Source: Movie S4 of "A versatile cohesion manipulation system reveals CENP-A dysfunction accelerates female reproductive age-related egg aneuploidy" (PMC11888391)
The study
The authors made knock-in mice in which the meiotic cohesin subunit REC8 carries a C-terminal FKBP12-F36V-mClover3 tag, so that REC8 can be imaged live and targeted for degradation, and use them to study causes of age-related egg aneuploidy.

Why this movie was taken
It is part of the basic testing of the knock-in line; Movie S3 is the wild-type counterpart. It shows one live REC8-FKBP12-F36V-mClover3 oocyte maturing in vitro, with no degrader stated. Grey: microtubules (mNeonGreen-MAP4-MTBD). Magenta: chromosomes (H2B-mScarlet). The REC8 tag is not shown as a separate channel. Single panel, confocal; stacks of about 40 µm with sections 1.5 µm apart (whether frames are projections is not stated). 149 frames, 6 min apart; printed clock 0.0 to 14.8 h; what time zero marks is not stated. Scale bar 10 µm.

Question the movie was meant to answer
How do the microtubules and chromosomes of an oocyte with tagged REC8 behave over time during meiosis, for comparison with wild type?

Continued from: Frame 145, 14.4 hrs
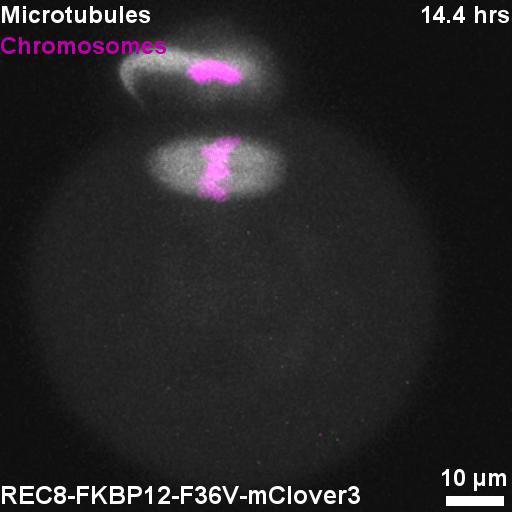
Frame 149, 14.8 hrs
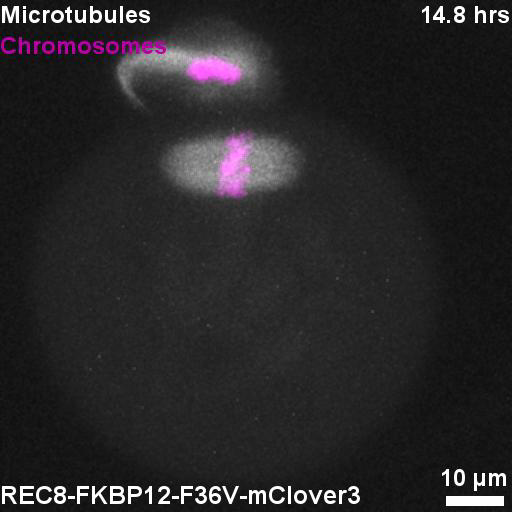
The oocyte is now a mature egg holding metaphase II. Its H2B-marked plate has stayed in one band across the spindle for about an hour, with no sets parting, which makes cytostatic arrest (EMI2 restraining APC/C) more likely, though the movie ends too soon to prove it. Short chromatin projections at the plate edges came and went, pointing toward one pole at 14.5 h and toward the other at 14.7 h, probably reflecting kinetochore oscillation on bioriented sisters. The MAP4-marked spindle kept its length, about 24-25 µm, and slid unevenly some 2-3 µm along the cortex relative to the polar body. Cortical actin flow might do this, but the shift is small. The polar body did not visibly change.

Overall, this oocyte with tagged REC8 aligned its homologues, separated them without a visible bridge, and then held a second plate, as expected if arm cohesin is cleavable and centromeric cohesin persists. Single chromatids within the plate remain possible, and equivalence needs the wild-type movie and more oocytes.

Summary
Acentrosomal microtubules pull on chromosomes while cohesin resists, and staged cohesin cleavage permits two divisions without an intervening interphase. The oocyte began probably in prophase I (0.0 h) and activated MAP4-marked organizing centres by 0.7 h, as its nucleus moved off centre. Its envelope probably broke down between 1.2 and 1.3 h, when the reporter filled the nuclear area. An early elongated spindle (longest at 2.6-2.8 h) shortened and widened into a rounded mass by 3.6 h, then re-formed along another axis. The H2B-marked chromosomes formed a plate by 6.5-6.8 h, but it loosened repeatedly. The spindle approached the cortex until about 8 h, probably by actin-based transport, and swung rapidly from about 10.1 h.

Homologue sets had separated by 10.8 h, as expected if separase cleaved arm REC8. Furrowing was evident by 11.0 h; the narrowing midbody lost its visible microtubules by 12.4 h, as a second spindle assembled around the retained chromosomes. A central band was present by 12.5 h, outlying chromosomes joined it by 13.8 h, and the plate held to 14.8 h, consistent with protected centromeric cohesion and metaphase II arrest.

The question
The movie answers this partly. It clearly shows one oocyte with tagged REC8 building a bipolar spindle, aligning its chromosomes (6.8, 10.1 h), separating them into two sets of similar H2B signal without a visible bridge or lasting laggard (10.8-11.2 h), extruding a polar body and holding a second plate (13.8-14.8 h). Anaphase came about 9.5 h after probable envelope breakdown. The wild-type oocyte of Movie S3 follows the same sequence on its clock, entering anaphase at about 10.2-10.3 h and forming a second spindle. The tag therefore blocks neither division nor, apparently, the cohesion needed for alignment. Unresolved chromosomes leave open small segregation errors, hidden univalents or single chromatids. The REC8 signal is not displayed, so cleavage and protection are inferred. One oocyte of each kind cannot establish equivalence.

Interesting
1. Chromosomes repeatedly left and rejoined the metaphase I plate (7.1-9.8 h). This could be ordinary error correction or slightly weakened cohesion. I am fairly sure of the excursions, not their cause; the wild-type spindle is seen mostly end-on, so it gives no fair comparison. Kinetochore tracking in tagged and wild-type oocytes, with chromosome spreads for univalents, would test this.

2. The spindle swung nearly side-on before anaphase, then turned back the opposite way as it elongated, pointing one set outward (10.1-10.9 h). From 9.7 to 10.7 h its axis turned about 130° and its centre circled the oocyte by about 80°, while cytoplasmic texture turned only about 40°. Whole-oocyte rolling in the image plane thus explains part; cortical actomyosin could drive the rest, though out-of-plane rolling remains possible. I am confident of the turn and its reversal, moderately of movement relative to the cell. Cortical landmarks tracked in 3D, plus acute actin or myosin inhibition, would separate these.

3. The polar body kept clumped chromatin and formed a curved microtubule bundle while the egg built a bipolar spindle (12.5-14.8 h). In the wild-type movie the polar body did form a spindle-shaped array around its chromatin (about 11.7-13.3 h) before its microtubules became diffuse, so polar bodies can do this. Here it may lack enough spindle factors, CDK1 activity or space, or polar bodies may simply vary. I am sure of the difference, unsure of the reason and of any link to the tag. Scoring many polar bodies of both genotypes, with CDK1 and Ran-GTP sensors, could distinguish these.

